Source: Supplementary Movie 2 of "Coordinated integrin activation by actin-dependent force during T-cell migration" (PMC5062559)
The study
The authors insert a fluorescent tension-sensor module (two fluorescent proteins joined by an elastic linker) at different positions in the cytoplasmic tails of the LFA-1 subunits αL and β2, and image T cells moving on coated glass.

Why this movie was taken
It is a check on the sensor constructs. Jurkat T cells (clone E6.1) carry one β2 sensor each, introduced by lentivirus, and still make their own normal β2; non-transduced Jurkat cells are the comparison in this experiment. Cells are on ICAM-1, the LFA-1 ligand (20 µg/ml), with or without the chemokine SDF-1α (100 ng/ml), at 37 °C. Images are greyscale DIC (20x objective), so no fluorescent marker is shown. Title cards (the first reads "Movie 2a") appear to divide the film into sections; labels name the construct and condition, e.g. "bTS6 on ICAM-1 with sdf1-a". The clock at upper left is in seconds. The caption gives one frame per 60 s, but the methods give 30 s. No scale bar is visible in the frames seen.

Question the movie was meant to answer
How do cells carrying each sensor look and move on ICAM-1, with and without SDF-1α?

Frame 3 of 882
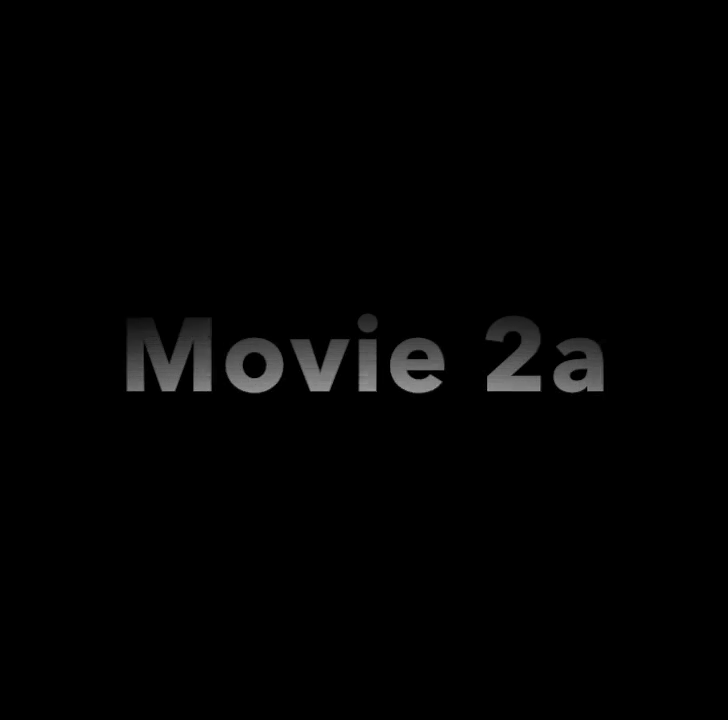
The system is a T cell's grip on its surroundings. Jurkat T cells carry LFA-1, an αLβ2 integrin whose outer domains bind ICAM-1, here coated on glass. The short β2 tail inside the cell recruits talin and kindlin, which link the receptor to actin. From other work, SDF-1α acts through the receptor CXCR4 to activate Rap1 and talin, moving LFA-1 towards its extended, high-affinity shape while also driving actin polymerisation and polarity. Actin flowing rearward then pulls on ICAM-1-bound LFA-1, turning flow into traction at the front, and the rear must let go for the cell to advance.

The tension sensor sits in that force path, so an insertion in the β2 tail could block adaptor binding or weaken the actin link. The experiment asks whether sensor-bearing cells still spread, polarise and crawl, with and without chemokine. Because these cells also make normal β2, which competes for αL, good migration would argue against a strongly disruptive sensor but would not prove that the sensor subunit itself carries the load.

No cells are visible yet: this frame is only the "Movie 2a" title card, so their adhesion, shape and motility at the start remain unknown.

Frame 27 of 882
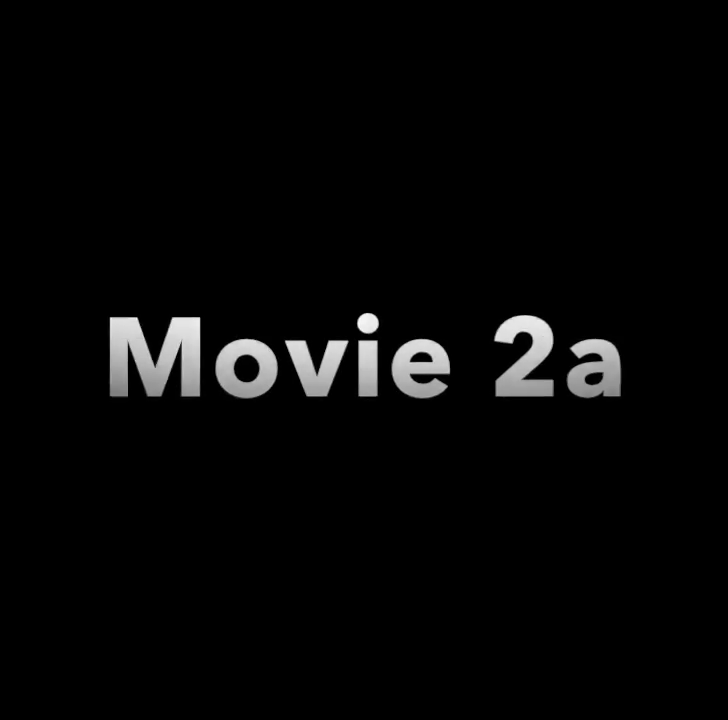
The T cells have still not been shown: the "Movie 2a" title card fills this whole interval and is only now starting to fade, so nothing has yet been learned about how sensor-bearing or non-transduced Jurkat cells adhere, polarise or crawl. No experimental time can be assigned to these frames either, since the cells' clock has not appeared.

When the cells do come into view, the first thing to judge is whether they sit round and loosely attached or have flattened onto ICAM-1 with a broad front and a narrow rear. Shape alone will not separate weak LFA-1 binding from poor polarity signalling; a cell that spreads but stays in place would point more towards missing polarity or failed rear release, whereas one that drifts without spreading would suggest weak adhesion.

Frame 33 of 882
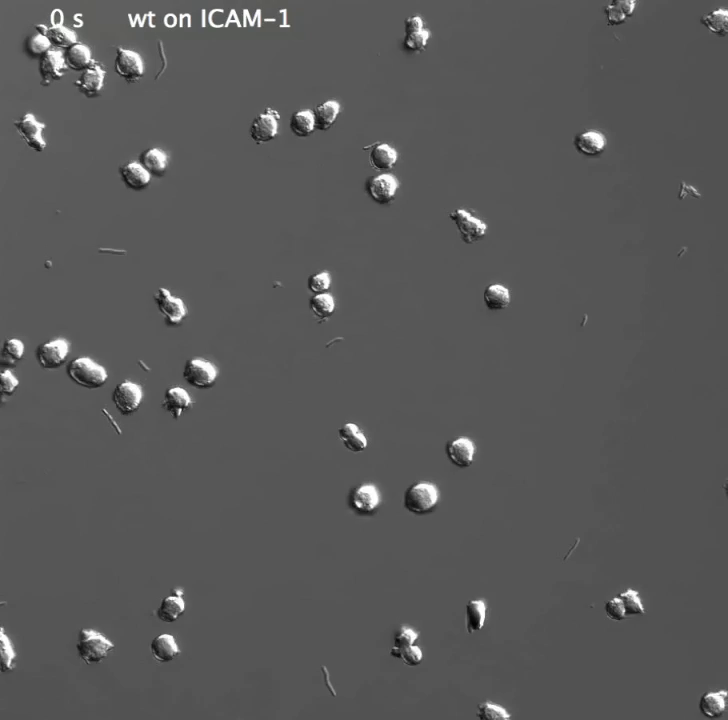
The non-transduced Jurkat cells (labelled "wt", so presumably the comparison cells) start on ICAM-1 without chemokine and are mostly not polarised. At 0 s most are round or oval, with strong DIC relief and sharp shading that suggest tall bodies with little flattening onto the glass. This fits LFA-1 that is largely in its low-affinity shape, with little talin-linked actin pulling on ICAM-1, though cells that had only just settled would look the same.

A minority already have lumpy, angular or elongated outlines with small knobs or points at the edge, so their actin cortex is probably pushing out locally, but none shows a clear broad front and narrow rear. Several cells touch in pairs or a small cluster; cell–cell adhesion, chance settling or recent division could each explain this.

A few thin rods, some about as long as a cell is wide, lie on the glass between the cells and one touches a cell. They may be bacteria or debris, so even this baseline may include a foreign stimulus.

The clock has not advanced, so attachment and crawling cannot be judged yet. These cells set the baseline for the sensor lines.

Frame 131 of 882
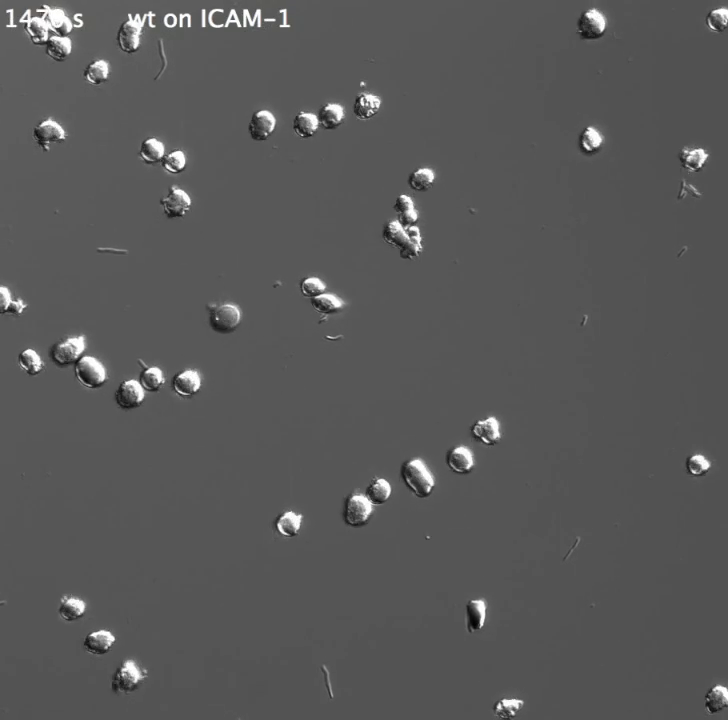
The non-transduced cells stay on ICAM-1 for 1,470 s as two populations: a round majority that hardly moves and an irregular minority that crawls. Many round cells shift by a fraction of a cell width and keep their places to the end, and some touching pairs pivot yet stay together. Recent settling is therefore a weaker explanation for their roundness at 0 s; LFA-1 that holds them without organised traction fits better.

The irregular cells keep pushing out and retracting rounded knobs, probably blebs or short actin protrusions. One that starts at the lower right and one below the centre each creep five or more cell diameters, and the first ends at the tip of a row of round cells. At the upper right one pair breaks up by about 630 s: one member leaves towards another row, while the other becomes lobed and is joined by a wandering neighbour in a clump. Directions differ, so this is probably their own motility rather than bulk drift. No knob becomes a lasting front, so actomyosin is active but poorly polarised, yet some cells can grip and release without chemokine.

One smooth, low-relief round cell enters and travels many diameters on a nearly straight path without elongating. It is probably loose or dying and carried by fluid, so it should not count as crawling.

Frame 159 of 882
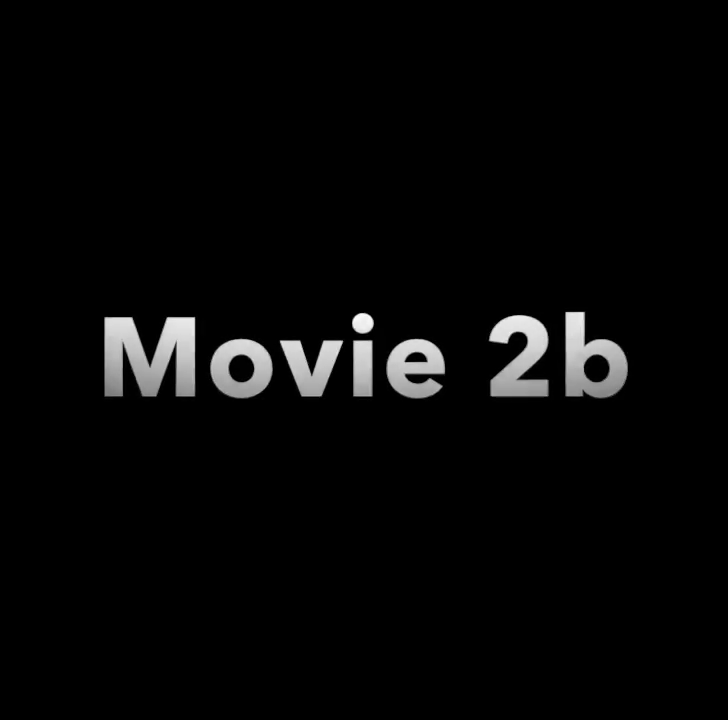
The non-transduced T cells' record on ICAM-1 ends at 1,470 s, with most cells still round and none holding a lasting front. The "Movie 2b" card then fills the interval, so no further cell behaviour is seen. The baseline is therefore mixed: without chemokine, most of these cells stay on ICAM-1 but barely spread or crawl over roughly 25 minutes, while a lobed, blebbing minority covers several cell diameters.

That baseline limits the sensor test. A sensor line that also stays round without SDF-1α would match most of these cells, but a damaged β2 tail could hide behind the already low activity; loss of the crawling minority would be easier to notice. Chemokine should make the test more demanding if it raises LFA-1 affinity and actin polarity as it does in other T cells, because the talin–actin link would then be needed for spreading and traction. The card does not say which cells or condition come next, and they should be treated as a separate recording until the label appears.

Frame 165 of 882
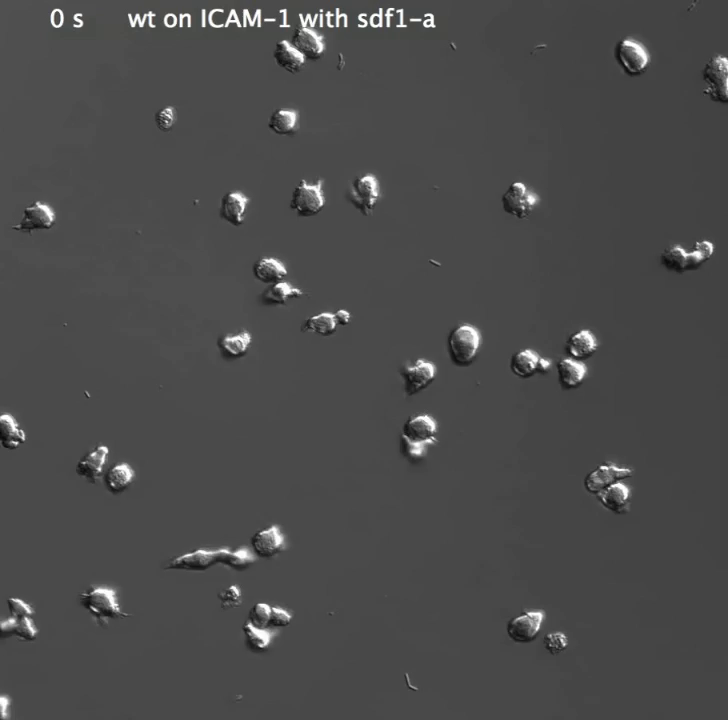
The non-transduced cells, now on ICAM-1 with SDF-1α, already show more active edges at 0 s than the chemokine-free cells did. Many have spikes, knobs or one-sided extensions, and one is drawn out over several cell widths into a tapered, lumpy shape. CXCR4 signalling has probably driven actin protrusion and raised LFA-1 affinity, so that some protrusions now hold on to ICAM-1; spikes pinned at their tips would look like this, as would retraction fibres left by a withdrawing edge. How long the chemokine had acted before the clock started is not shown, and this is a different field of cells, so the contrast is suggestive only.

The response is uneven: several cells remain smooth and round or oval, and most bodies still look tall. The elongated cell could be crawling or stretched by a rear that will not release; only movement will tell. A few small, granular bodies are probably dying cells or fragments.

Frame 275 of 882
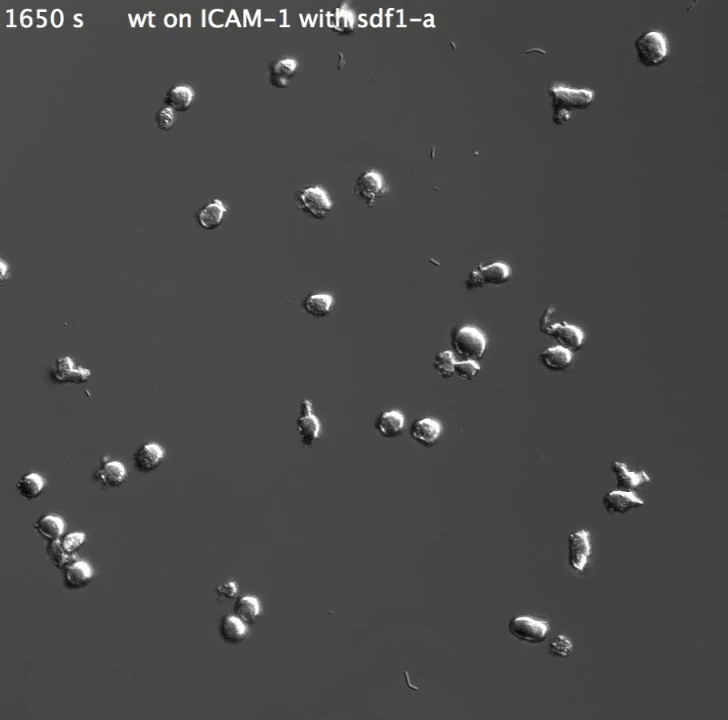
SDF-1α-treated non-transduced cells move around more than the chemokine-free ones, in short bouts of elongation and rounding rather than steady crawling. The typical displacement over 300 s rises from about 0.3 to 0.5 of a cell diameter, mainly because more cells take part. One upper-left cell starts compact, elongates with knobbed ends as it creeps about three diameters, then rounds up beside a granular body. This is probably CXCR4-driven actin protrusion with brief LFA-1 grip on ICAM-1, followed by actomyosin contraction that pulls the body along. Cells take different directions, and the granular bodies barely shift, which argues against bulk drift.

The drawn-out cell seen at 0 s loses its tapered end and becomes two lobes joined by a thin neck by 270 s. One lobe blurs as it lifts off the glass and is gone by about 510 s, probably drawn back into the body. Another drawn-out cell near 1,080 s is no longer so by 1,380 s, so stretched cells generally do let go; permanent rear trapping is unlikely. Contacts form and break repeatedly.

No broad, flattened front appears, and some cells stay nearly in place throughout. By 1,650 s many are round, perhaps between bouts or with fading CXCR4 signalling. Chemokine therefore seems to raise motility in some cells without producing uniform polarity, although a different field limits the comparison.

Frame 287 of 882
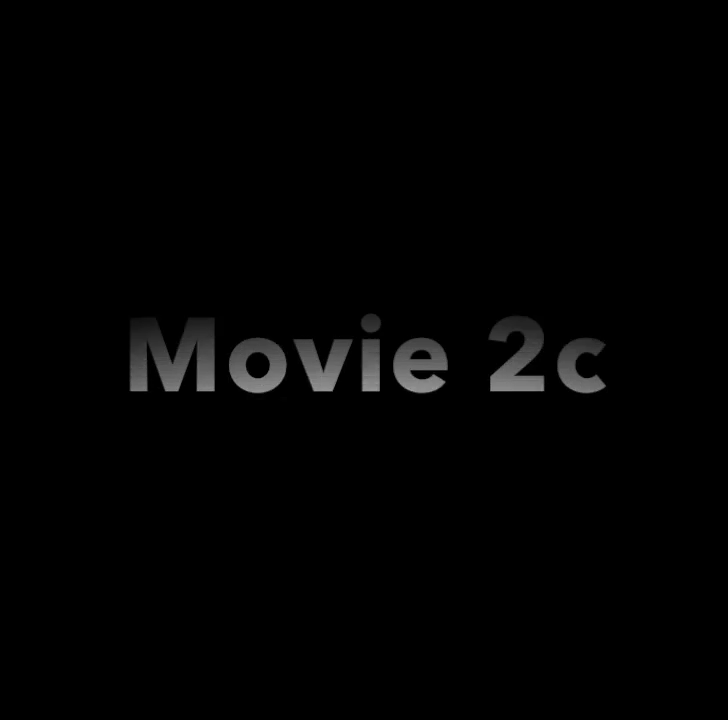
The SDF-1α-treated non-transduced cells keep remodelling until their record ends at about 1,770 s, with some changing shape within 30 s, so general fading of CXCR4 signalling now looks less likely than pauses between bouts. At far left, an angular cell stretches out, takes on a two-lobed dumbbell shape, then draws together and swings round. A central stalked cell pushes ragged extensions from its base while keeping the stalk. Another round cell grows a side knob that lasts at least 60 s. Probably local actin protrusion and cortical contraction compete in different parts of the same cell.

Movement stays limited: one cell separates from its neighbour and shifts about a cell width, but many others only change shape. This fits brief LFA-1 grip without a lasting front, though weak polarity alone could give the same result.

The "Movie 2c" card then appears; its cells and condition are not yet shown. A sensor line should be judged against this active but inefficient chemokine response, not against steady crawling.

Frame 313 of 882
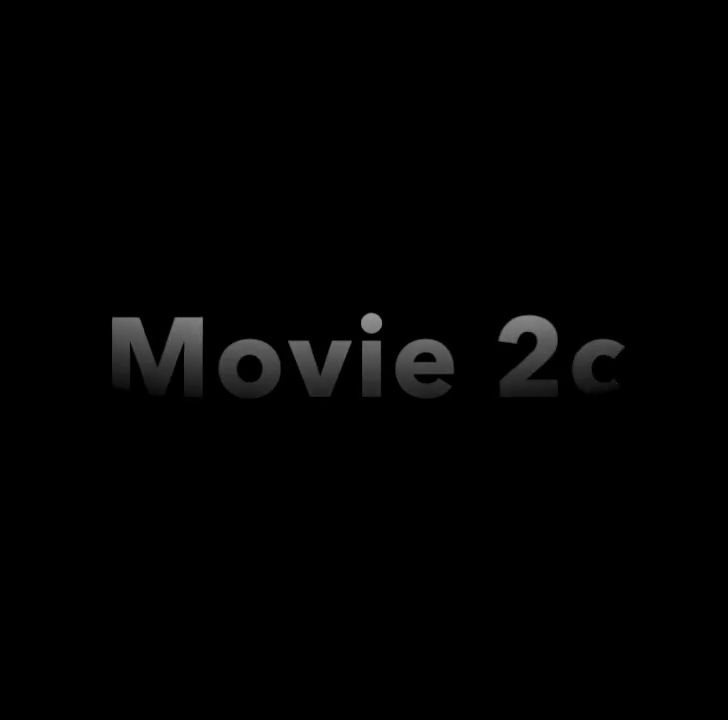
No T cells are visible in this interval: the "Movie 2c" card fills it and is only now fading, so the cells add no new evidence about LFA-1 grip or motility, and their identity and chemokine condition remain unknown until the label appears.

If a sensor line comes next, the two non-transduced records set different tests. Without SDF-1α, round, barely moving cells would be normal, so only a gain, such as firm spreading or drawn-out, stuck cells, would stand out; that could mean a β2 tail insertion that favours the active shape of LFA-1 or slows its release. With SDF-1α, the useful sign is whether cells still alternate between elongation, short displacement and rounding. Protrusion without displacement would point to poor coupling between LFA-1 and actin rather than failed CXCR4 signalling, although the cells' own β2 could mask a partial defect.

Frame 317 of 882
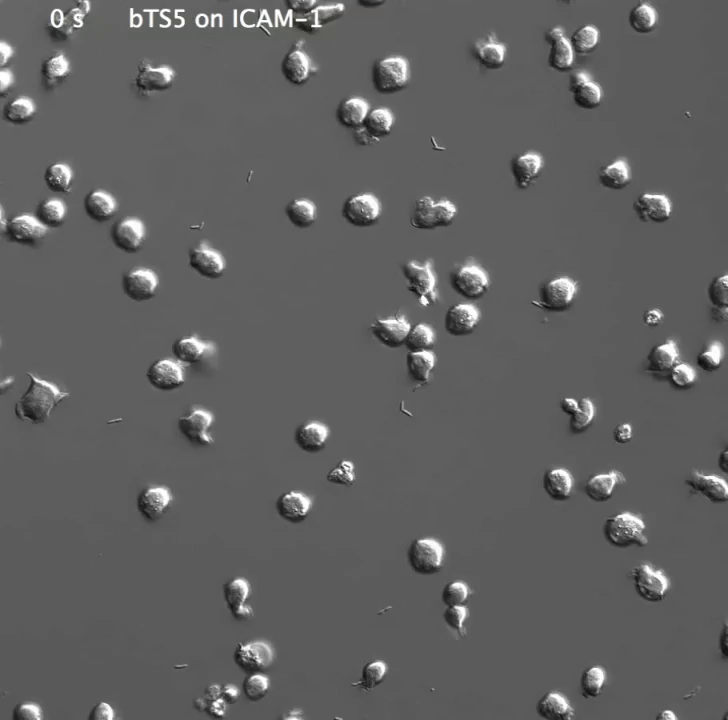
The T cells carrying the β2 sensor bTS5 begin on ICAM-1 without chemokine, and their edges are already active. Many remain round and tall, as in the chemokine-free non-transduced cells, but a sizeable share have knobs, ragged edges or short tapered tails. This suggests local actin protrusion and cortical contraction continue with the sensor present.

One cell near the left edge is flattened, with low relief and pointed corners, as if pulled between several adhesion sites. It may hold ICAM-1 firmly through active LFA-1, but it is a single cell, and DIC cannot show how much sensor it carries. It is therefore weak evidence that the insertion favours adhesion.

Small granular bodies and a blebbed cluster are probably dying cells. Short rods between the cells, some bent into a V, could be bacteria or debris; bacteria could themselves stimulate the T cells. The clock is at 0 s, so whether these protrusions give grip and displacement is not yet known.

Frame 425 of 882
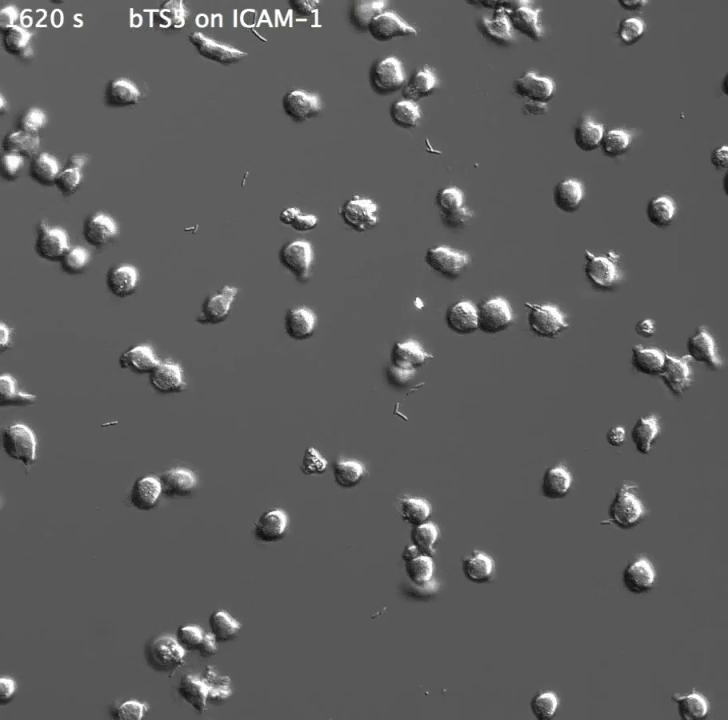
The bTS5 cells turn their edge activity into movement without chemokine, so the inserted sensor does not stop them from gripping and releasing ICAM-1. Over 1,620 s many elongate, shift by a cell diameter or more and round up again, in differing directions, while nearby rods barely shift. One right-of-centre cell draws out a long tail by 810 s and is compact again by 1,080 s. Probably brief LFA-1 traction and actomyosin retraction alternate, much as in the SDF-1α-treated non-transduced cells.

The flattened cell at the left edge stretches between two points by 540 s, becomes compact by 720 s and spreads again in part by 1,080 s, so it weakens the idea that bTS5 locks LFA-1 in a grip. Others stay round, and one touching pair mainly pivots.

These cells reshape more than their chemokine-free baseline and fewer of them stay exactly in place, but they do not travel further: a typical cell moves about 0.3 diameters in 300 s in both records. The insertion may favour active LFA-1, but a different culture or extra β2 could do the same, and endogenous β2 may carry the load. The isolated rods neither swim nor lengthen, so if they are bacteria they are not visibly growing.

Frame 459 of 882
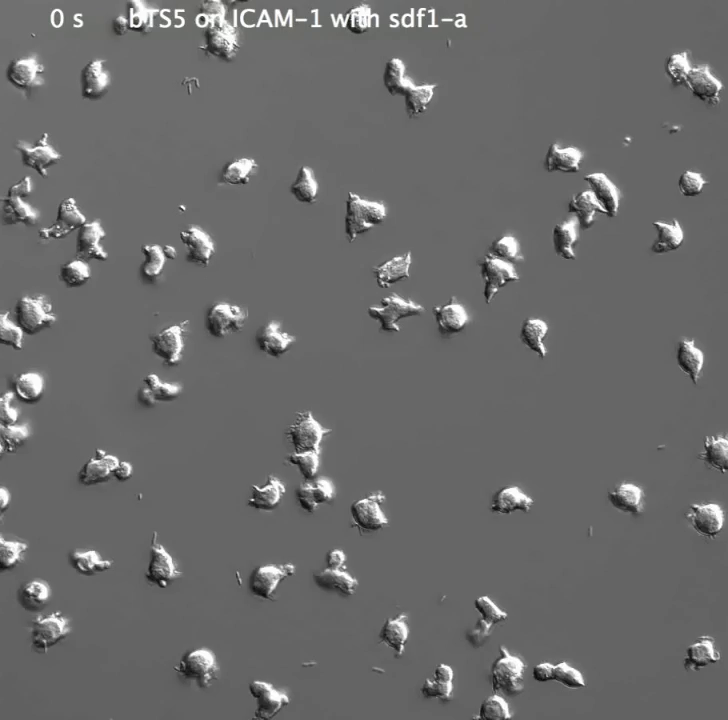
The bTS5 cells respond strongly to SDF-1α: at 0 s of this new recording most are already angular, tapered or covered in spikes and knobs, and few remain smooth and round. CXCR4 signalling has probably driven actin protrusion over much of the cortex while raising LFA-1 affinity. Several cells, including a triangular one and a multi-pointed one near the centre, have concave edges between sharp corners, as if contraction pulls against a few ICAM-1 grip points. The inserted sensor therefore does not block the shape response, although endogenous β2 may supply the grip.

More cells are irregular than in either chemokine-free bTS5 cells or SDF-1α-treated non-transduced cells at 0 s, but the field and chemokine exposure differ, and sharper focus may reveal more spikes. Many cells have several competing points rather than one front, so crawling cannot be inferred yet.

Similar rods recur here, some joined in a branched group of equal-sized units, which fits bacteria better than debris; they could also stimulate these cells.

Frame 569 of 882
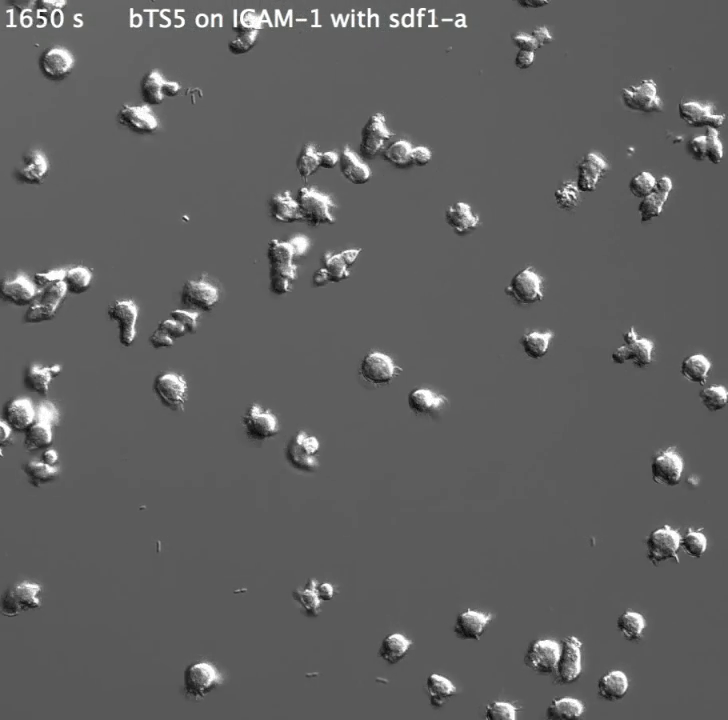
The bTS5 cells turn their SDF-1α-driven protrusion into extensive movement, so the sensor does not prevent cycles of grip and release on ICAM-1. Over 1,650 s they reshuffle their neighbourhoods almost completely while the rods keep nearly fixed positions, which argues against bulk drift. Left of centre, several cells gather into a tight group by 570 s that has dispersed by 810 s, whereas a nearby group around a granular cell persists to at least 1,110 s. Probably brief LFA-1 traction and contraction break some cell contacts while others hold.

Sharp-cornered cells become fewer, and by 1,650 s many are round with short spikes, especially at lower right. CXCR4 desensitisation could contribute, but the pace of movement stays steady and elongated and lobed cells remain, so pauses between bouts are also possible. No cell shows a lasting broad front.

These cells appear more mobile than the SDF-1α-treated non-transduced ones, with about a third of 300 s intervals covering more than a cell diameter against a fifth. Different fields, possible extra β2 and intact endogenous β2 prevent crediting the sensor itself. The rods neither swim nor visibly lengthen, so if they are bacteria they are not growing over this half hour.

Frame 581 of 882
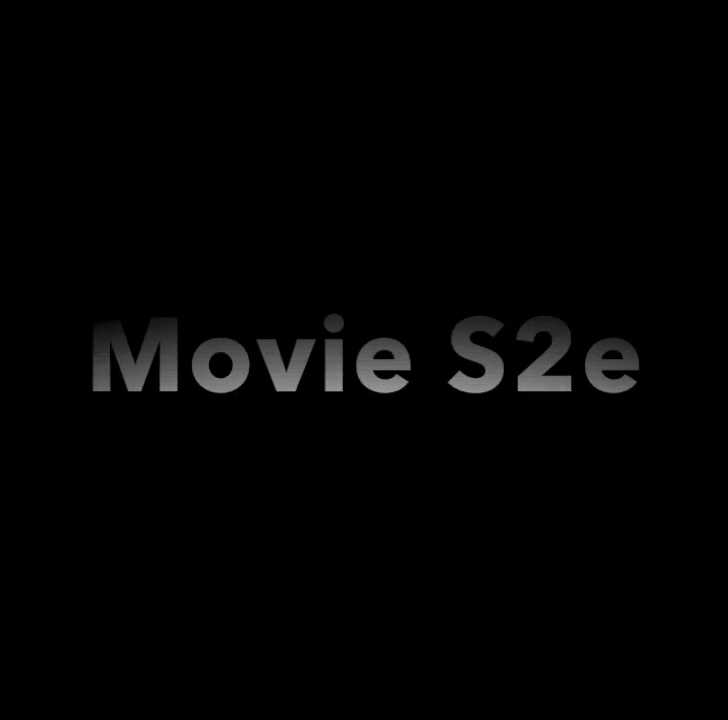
The bTS5 cells keep converting SDF-1α signalling into movement until their record ends at 1,770 s, and some cells that were round at 1,650 s become active again. Near the lower right, one short-spiked cell elongates by 1,680 s and stays stretched. A neighbour slips past an adjoining pair, covering about two diameters by 1,770 s while staying compact. This favours pauses between bouts over general CXCR4 desensitisation, and shows that elongation is not required for displacement.

Above centre, loosely spaced cells draw into a chain by 1,740 s; one joins after losing its pointed end, probably as that adhesion releases and the cortex contracts. Their motility brings them together, and LFA-1 binding ICAM on neighbouring T cells could then hold them, though chance crowding is possible. Other round cells barely move, which argues against bulk flow.

The "Movie S2e" card then appears, leaving the next cells and condition unknown.

